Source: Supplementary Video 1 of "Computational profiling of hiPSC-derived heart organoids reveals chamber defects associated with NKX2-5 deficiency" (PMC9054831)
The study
The authors grow three-dimensional heart organoids from human stem cells with two protocols, one without retinoic acid (RA-, aimed at ventricular lineage) and one with it (RA+, aimed at atrial lineage). They use them to compare normal cells with cells carrying changes in the gene NKX2-5.

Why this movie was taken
It is part of the basic description of the RA- organoids. It shows unmutated organoids of the WTC line at day 30 of differentiation. The line carries an ACTN2-eGFP reporter that labels heart muscle cells, but the frames appear to be greyscale transmitted light, with no green visible. Single panel; parts of several organoids are in view. The methods say organoid recordings were taken at 50 ms intervals on a Leica DMI6000 microscope; whether the file plays in real time is not stated. No scale bar or clock is shown.

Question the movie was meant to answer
Do the organoids show any activity of their own at this stage, and if so, of what kind, where, and with what timing?

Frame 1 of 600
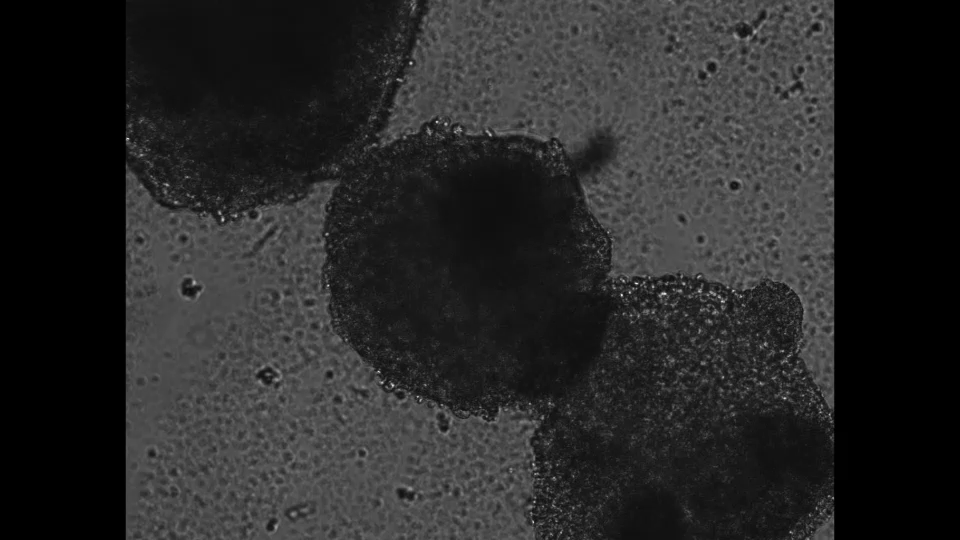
These heart organoids are dense tissues of stem-cell-derived cells, made without retinoic acid to favour ventricular heart muscle, probably with some non-muscle cells among them. In heart muscle generally, an action potential lets calcium in through L-type channels, the sarcoplasmic reticulum releases more, and myosin pulls on actin in sarcomeres anchored at Z-discs by alpha-actinin, the ACTN2 product. Gap junctions pass the excitation on, so coupled cells shorten almost together. Immature stem-cell-derived cardiomyocytes often fire without a stimulus, because weak inward-rectifier current leaves their resting potential unstable and pacemaker current and calcium cycling can drive it to threshold. The movie asks whether these day-30 tissues do so, and where and how regularly.

Parts of three organoids lie against one another here. The central one is compact and rounded, with a core thick enough to block most of the light, while its lower neighbour is thinner and more granular over much of its area. Rounded cells bulge from their edges, possibly loosely attached or shedding. The organoids touch or overlap, but contact alone does not show that their muscle is electrically joined. A single frame cannot tell rest from contraction, so these outlines serve as the reference for any shortening.

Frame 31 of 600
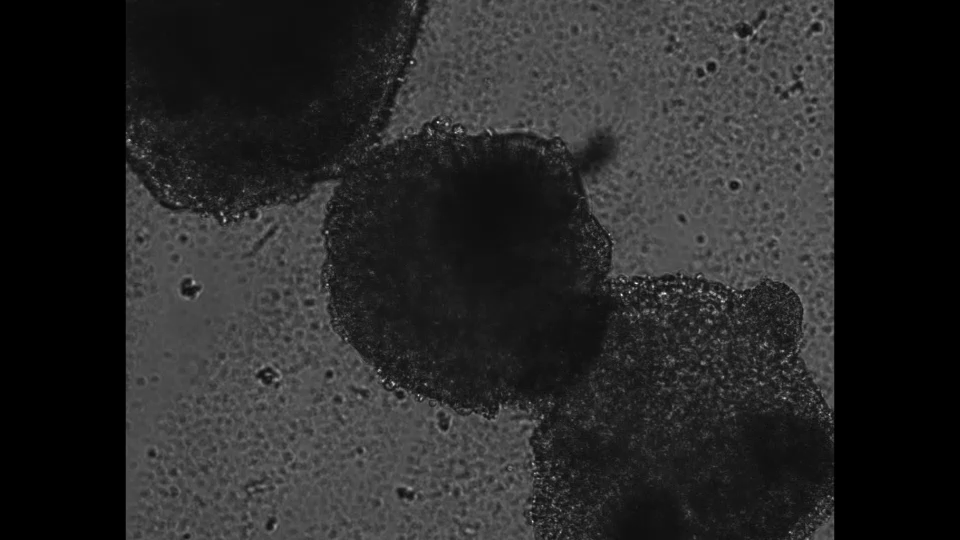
Muscle in the central organoid has probably gone through a contraction and most of a relaxation. Its upper shoulder, next to the thick core, starts to round outward at frame 10 as the notch in its flank deepens and its lower margin moves inward. The shape is fully changed by about frame 16, holds to about frame 27 and is roughly two-thirds reversed by frame 31. Loose cells in the medium keep their places, so this is tissue movement and not drift of the field.

A reversible change on this scale suggests coupled cardiomyocytes shortening together, with calcium reuptake and elastic recoil then restoring the shape. No stimulus is described, so the firing is probably spontaneous. The outline alone does not settle which shape is the shortened one. Each recorded image fills three file frames, so if images were taken 50 ms apart the altered shape lasted about 0.35 s.

The upper neighbour moves too: its lower edge swings toward the central organoid almost as far as the shoulder moves, and is returning by frame 31. It may be dragged through the contact or may contract itself. The lower neighbour barely moves, and one cycle gives no rhythm.

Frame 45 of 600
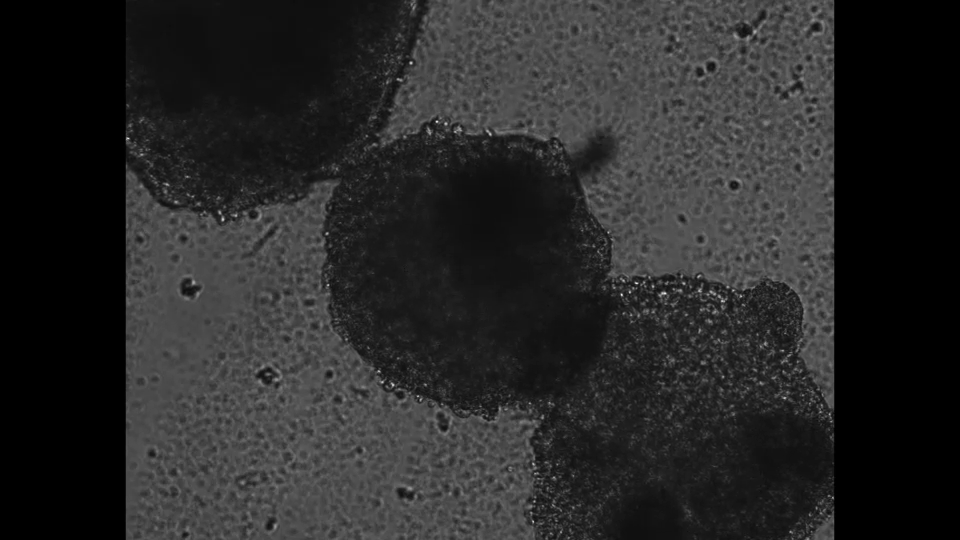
The central organoid's muscle finishes relaxing and then rests, with no second contraction by frame 45. Its upper shoulder settles further inward between frames 31 and 36, and the thick core shifts with it. After that the outline holds apart from a very small remaining creep, so the return ends in a slow tail. Late calcium removal by SERCA and the sodium-calcium exchanger, plus viscous recoil of the surrounding tissue, could both produce such a tail, and the outline cannot separate them.

The organoid keeps this flatter shape, which makes it the likelier resting state and the rounded shoulder the shortened one. If the rest is a true diastole, pacemaker-like cells are probably drifting back toward threshold, an electrical step that leaves no mark here. With the earlier deformation begun at frame 10, any next beat comes at least 35 frames later, nearly 0.6 s if each recorded image, three file frames, stands for 50 ms. The upper neighbour swings back together with the relaxation and then rests as well, while the lower neighbour stays almost still.

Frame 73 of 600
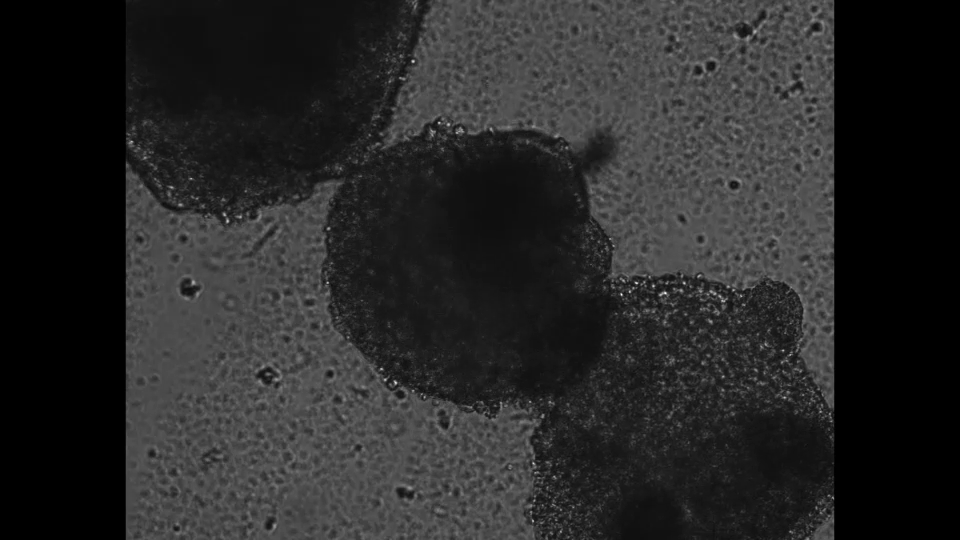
The central organoid's muscle contracts again after a long rest, which supports repeated beating. Its outline barely changes through frame 69; the movement starts at frame 70, and by frame 73 the lower margin has drawn almost fully inward, the flank notch has deepened and the shoulder has begun to round. This supports the flatter shape as rest, with much of the organoid shortening and pushing softer tissue aside. The margin covers most of its path within two recorded images, about 0.1 s if images are 50 ms apart, as expected if near-synchronous calcium release switches on the myosin quickly. The shoulder lags behind, so it may bulge because tissue elsewhere squeezes it.

Onsets lie about 60 frames, or 20 recorded images, apart: 1 s, or 60 beats per minute, at that interval. One interval cannot establish regularity. The upper neighbour's lower edge again swings toward the central organoid, already through about three-quarters of its travel by frame 73, while the lower neighbour moves far less. A mechanical tug could explain this, as could the neighbour's own contraction, so electrical coupling remains unproven.

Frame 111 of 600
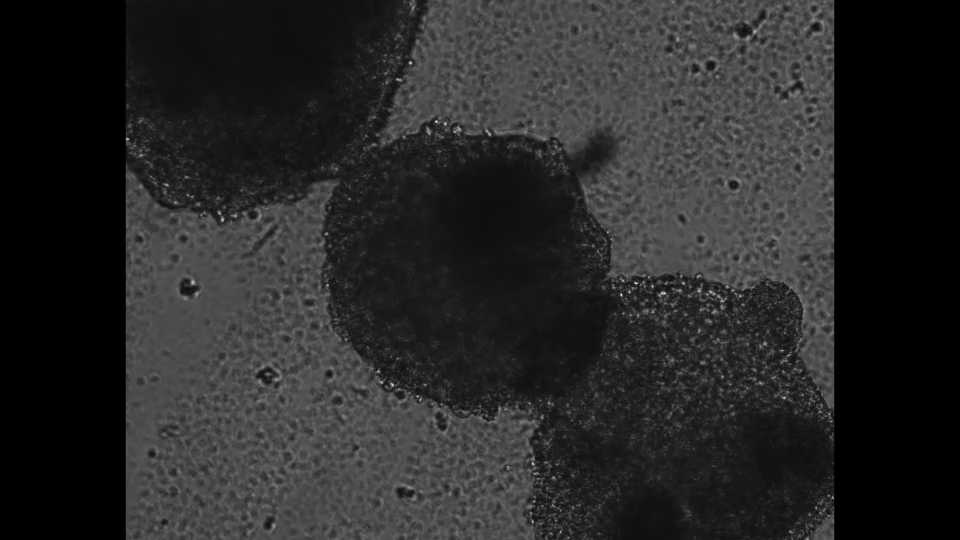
The central organoid's muscle holds its second contraction and then relaxes, repeating the first cycle closely. The shoulder reaches full rounding by about frame 76, stays so through frame 90, is about a third of the way back by frame 92 and is nearly flat by frame 98. It then holds that outline to frame 111, with the lower margin back out. The shortened state lasted about seven recorded images, near 0.35 s if images are 50 ms apart, like the first beat, which points to a reproducible twitch. An action-potential plateau with calcium entry through L-type channels could sustain it, as could slow calcium removal by an immature sarcoplasmic reticulum; shape alone cannot separate these.

The upper neighbour swings with the beat and back again, but this time its lower rim also deforms within itself, two to three times as much as in the first beat, briefly around frames 76 to 82. The swing itself is hardly larger, so a stronger pull explains this poorly. A short twitch of the neighbour's own muscle is possible. The lower neighbour barely moves. If the first interval repeats, the third central beat should start near frame 130.

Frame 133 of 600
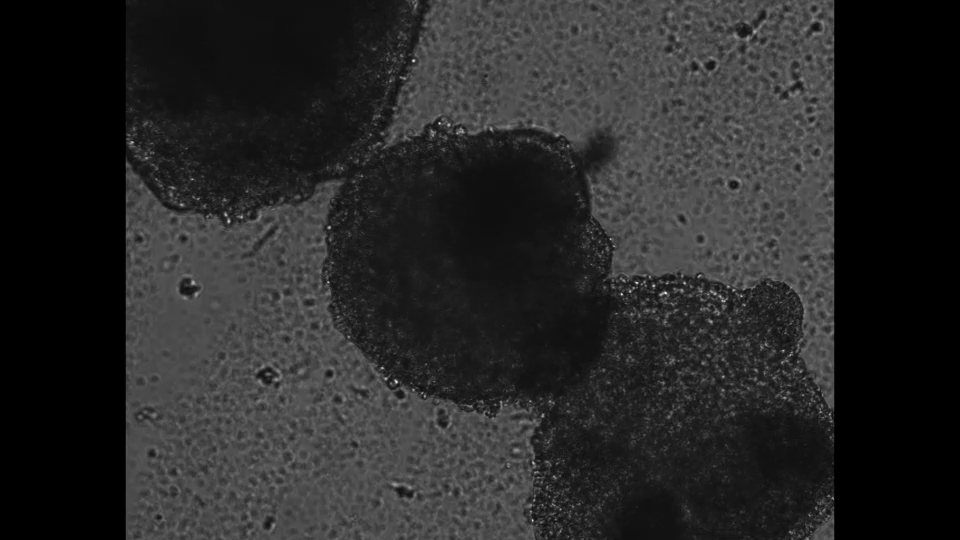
The central organoid's muscle starts a third contraction close to schedule, so its spontaneous activity now looks rhythmic. Its outline holds at rest through frame 126. The upper shoulder is rounding by frame 129, and by frame 133 the flank notch has deepened again and the lower margin has pulled in fully. Onset falls at about frame 127, some 57 frames after the last one against 60 before it: near 0.95 s, or 63 beats per minute, if each recorded image, three file frames, stands for 50 ms.

The same regions deform in the same way after each rest, which fits one dominant pacemaking site driving gap-junction-coupled muscle. That site could be anywhere in the tissue, since motion shows where tissue yields, not where excitation begins. Pacemaker current or a calcium-release clock could set the interval.

The upper neighbour swings toward the central organoid during this shortening, nearly as far as the shoulder moves, but mostly as one piece. Its internal deformation is back to the small amount seen in the first beat. A swing with little internal change favours a passive pull through the contact. The lower neighbour moves only about an eighth as far as the shoulder.

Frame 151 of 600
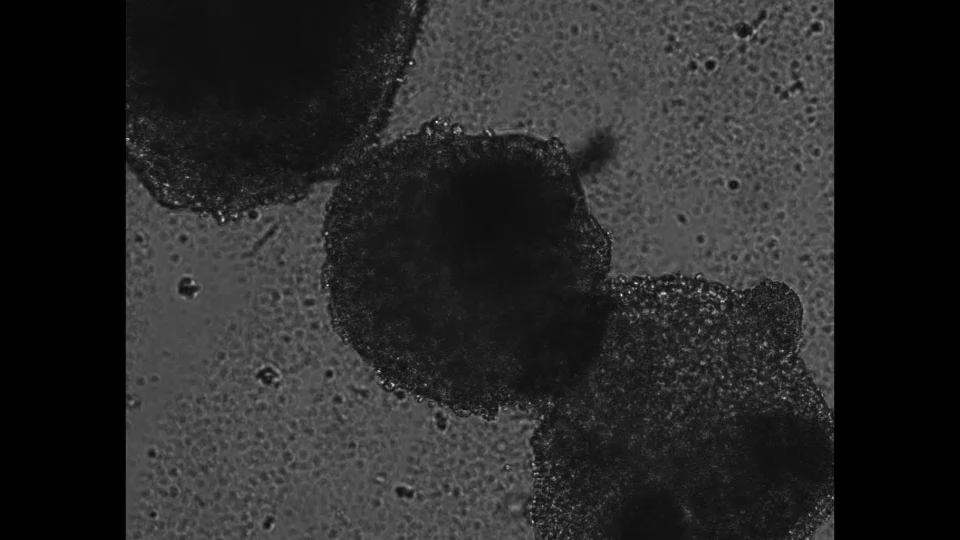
The central organoid's muscle holds its third contraction and then lets go, so a sustained shortening with a short release now appears in three consecutive beats. The shoulder stays rounded and the flank notch deep through about frame 144, with only slight easing at frame 145. The shoulder has fallen back about two-thirds by frame 148, and by frame 151 the notch has mostly flattened and the lower margin has moved out again. The shortened state lasted about seven recorded images, near 0.35 s if images are 50 ms apart, close to the earlier beats, and most of the release took two or three images, about 0.1 to 0.15 s.

A hold followed by a fairly abrupt release probably means that calcium stays high until repolarisation ends its entry, after which SERCA and the sodium-calcium exchanger clear it. Ventricular-type cells could sustain such a plateau, but shape cannot identify the chamber type.

The upper neighbour swings back in step with this relaxation, again fitting a passive pull, and the lower neighbour barely moves.

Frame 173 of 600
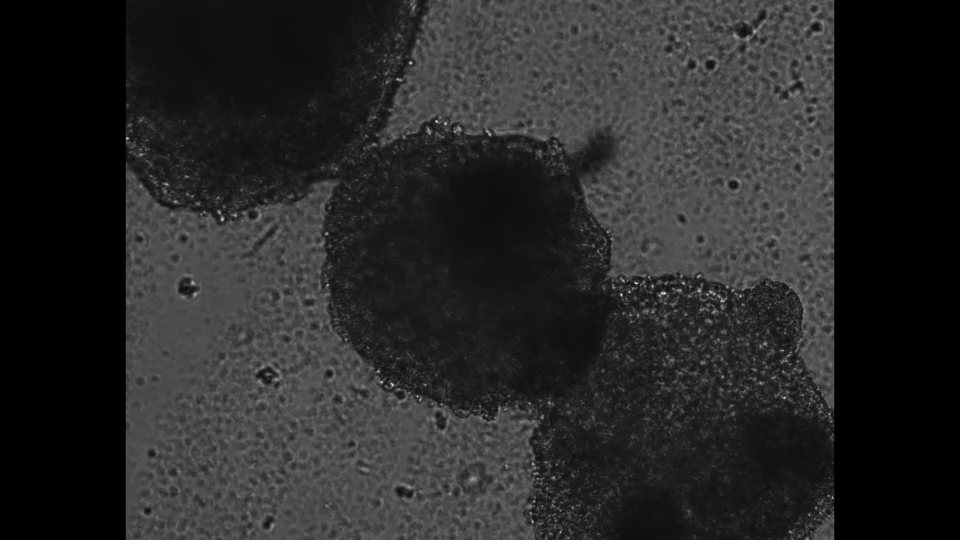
The central organoid's muscle is in diastole, with no fourth beat yet. The shoulder, shallow flank notch and lower margin hold essentially the same outline from frame 151 to frame 173, apart from a last slight settling, for at least 0.35 s if each recorded image, three file frames, stands for 50 ms. A steady outline suggests that calcium is low enough for few cross-bridges to form. The cells leading the rhythm are probably depolarising slowly toward threshold, but that leaves no mechanical trace.

No smaller twitch interrupts the rest, which argues against a competing pacemaking site strong enough to deform the organoid here. The upper neighbour also stays still, fitting a passive pull during the beats, though a coupled neighbour would rest too. With the third onset near frame 127, the earlier intervals predict a fourth near frames 184 to 187.

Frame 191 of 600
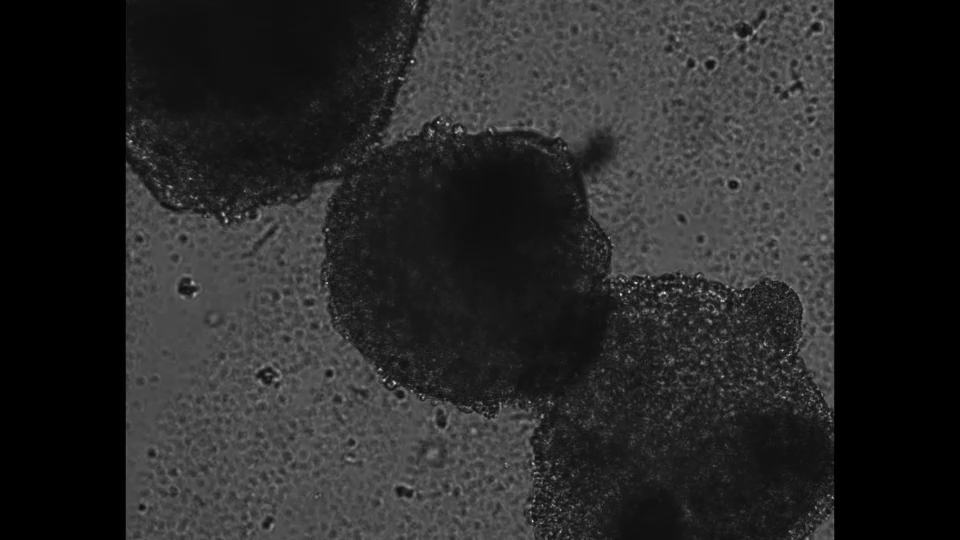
The upper neighbour's muscle probably twitches by itself just before the central organoid fires a fourth time. From frame 181 to frame 189, with a peak near frame 184, the neighbour's lower rim draws together from both sides while the central organoid is still at rest. The pattern matches the extra deformation during the second beat, about 105 frames earlier. Nothing in the central tissue moves enough to pull it, so it probably has its own pacemaking cells, although a pull from tissue outside the view is possible. The twitch is about a quarter the size of the central beat's movement.

The central muscle starts at frame 190: by frame 191 the lower margin is most of the way in, the notch has deepened and the shoulder is nearly halfway out. This interval is about 63 frames after one of 57, so the mean stays near 60, about 1 s or 60 beats per minute if each recorded image, three file frames, stands for 50 ms. At the shoulder, dense tissue pushes outward beneath the thin granular rim, which may be carried passively.

The upper neighbour then swings with this beat as before. The lower neighbour stays nearly still.

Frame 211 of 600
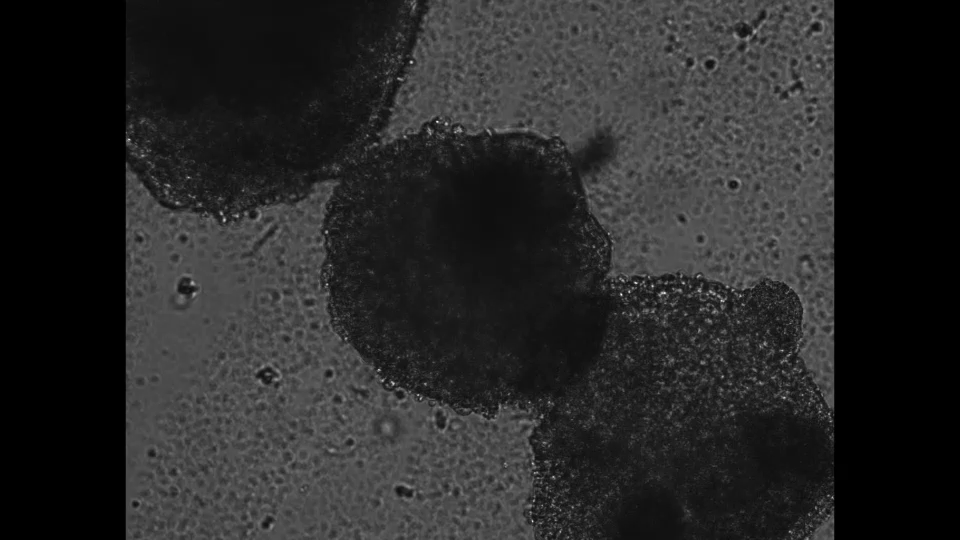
The central organoid's muscle sustains its fourth contraction and then lets go across the tissue almost at once. The shoulder is fully rounded by about frame 199 and the notch stays deep; a slight easing shows by frame 208. By frame 211 the shoulder has dropped back about two-thirds, the notch has partly flattened and the lower margin has moved out. The shortened state lasted about seven recorded images, near 0.35 s if images are 50 ms apart, in line with earlier beats and about a third of each cycle.

Roughly half of the whole movement is undone between two successive recorded images. So abrupt a release probably means coupled cells repolarise nearly together, with falling calcium and stored elastic strain restoring the shape. Onset and main release are therefore about equally fast, and only the small tail is clearly slow. No ripple interrupts the hold, which favours one prolonged twitch over a burst of fused ones.

The upper neighbour swings back with the release, consistent with a passive pull during the beat, while the lower neighbour stays nearly still.

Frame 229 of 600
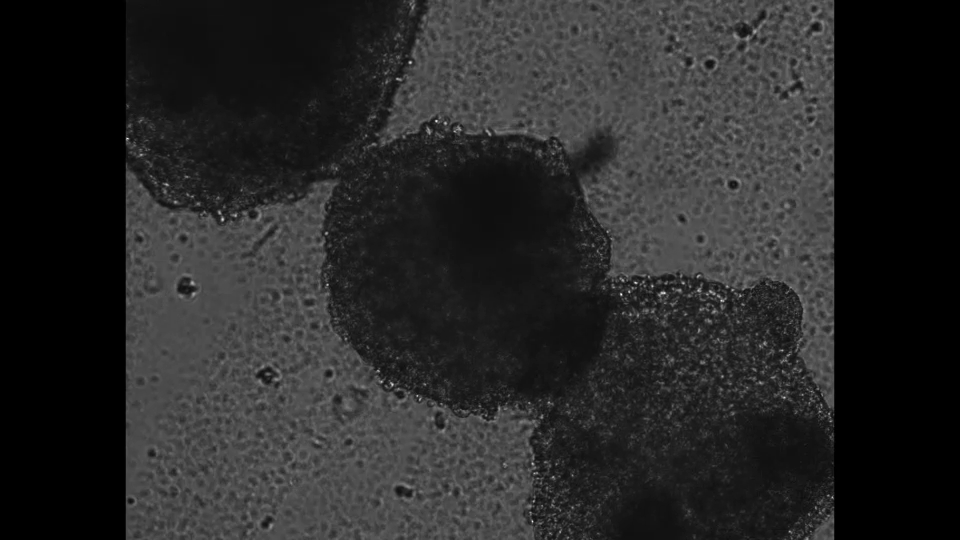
The central organoid's muscle finishes relaxing in a small, slow tail and enters diastole, with no fifth beat by frame 229. The shoulder and the dense core beneath it settle further inward, nearly all of it by about frame 214, and a faint residue fades to about frame 226; the outline then holds. Similar tails followed the earlier beats, so this two-stage return seems to be part of the normal cycle. Most force probably falls as the coupled cells repolarise, while the remainder reflects the last calcium removal or viscous creep in the non-contracting rim.

The tissue returns to nearly the same resting shape as before, so four beats have left no obvious residual shortening. The upper neighbour also rests, with no further twitch of its own in this interval. If the roughly 60-frame period continues, the central pacemaking cells should next reach threshold near frame 250.

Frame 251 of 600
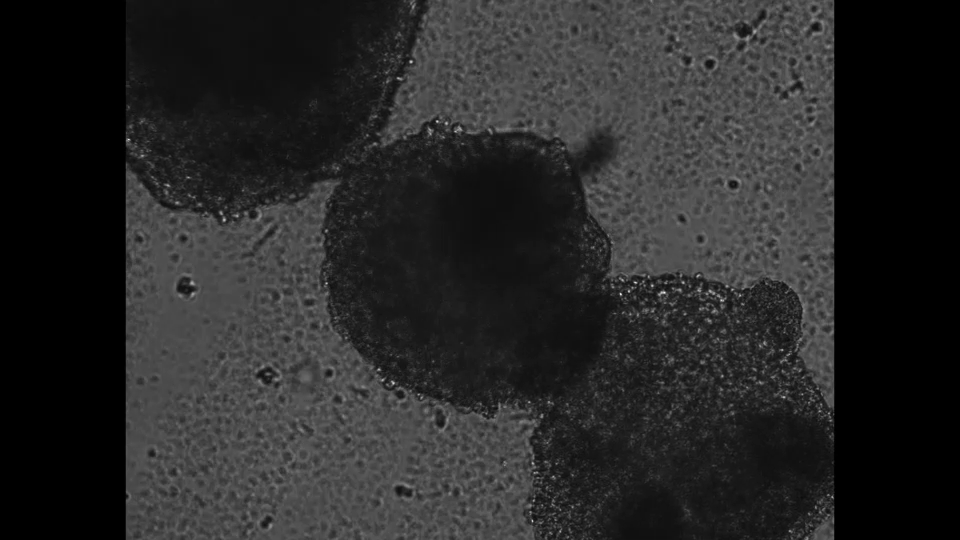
The central organoid's muscle contracts a fifth time, as predicted, so the leading cells keep a steady pace. Its outline rests through frame 249; by frame 251 the lower margin is almost halfway in, the flank notch is deepening and the shoulder has just begun to round. This onset, at frame 250, comes about 60 frames after the last. The four intervals so far run from about 57 to 63 frames, averaging 60, or 1 s and 60 beats per minute if each recorded image, three file frames, stands for 50 ms. The third beat came slightly early and the fourth followed a longer gap, so the timing does vary a little.

The lower margin again moves ahead of the shoulder by about one recorded image. The shoulder may therefore be bulging because muscle elsewhere squeezes it, rather than leading the contraction. This supports widespread recruitment over a twitch confined to the shoulder, but does not locate the pacemaker.

The upper neighbour starts its swing with the beat, while the lower neighbour stays nearly still. There is no separate twitch in the upper neighbour during this interval.

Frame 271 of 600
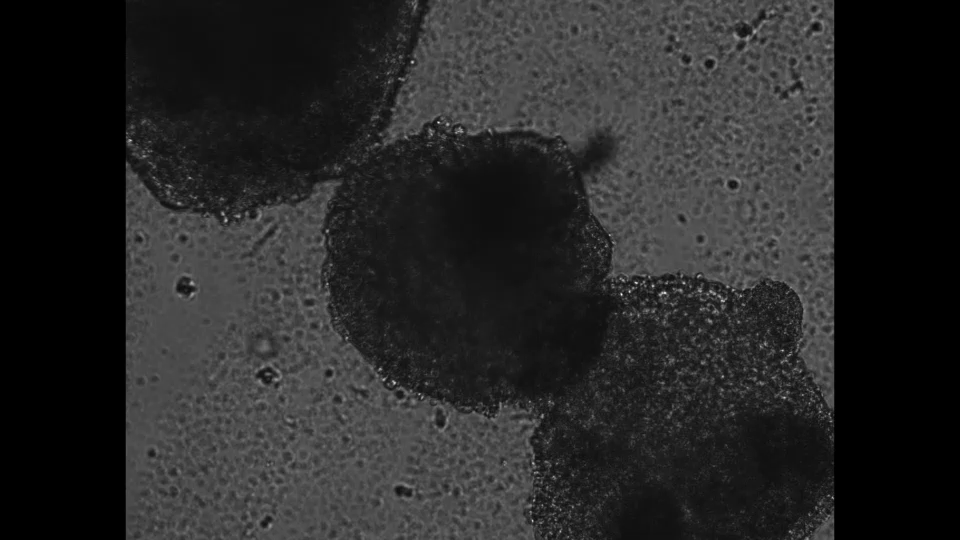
The central organoid's muscle completes its fifth contraction, holds it and begins a fast release, so the twitch keeps its duration as well as its rhythm. Frame 251 caught the muscle early in shortening: the lower margin is nearly fully in by frame 254, but the shoulder rounds fully only by about frame 256. The shape then holds through frame 268, and at frame 271 the shoulder is about 40 per cent of the way back and the notch is shallower. The shortened state lasted about seven recorded images, near 0.35 s if images are 50 ms apart, matching the earlier beats.

The granular tissue of the opposite flank moves inward and upward during the hold and starts back at frame 271, while its outer margin moves much less. This timing ties the flank to the beat, although passive strain could do the same as local shortening. Coupled cells probably repolarise almost together, letting calcium and force fall. The upper neighbour swings over and starts back with the same timing, with no separate twitch; the lower neighbour barely moves.

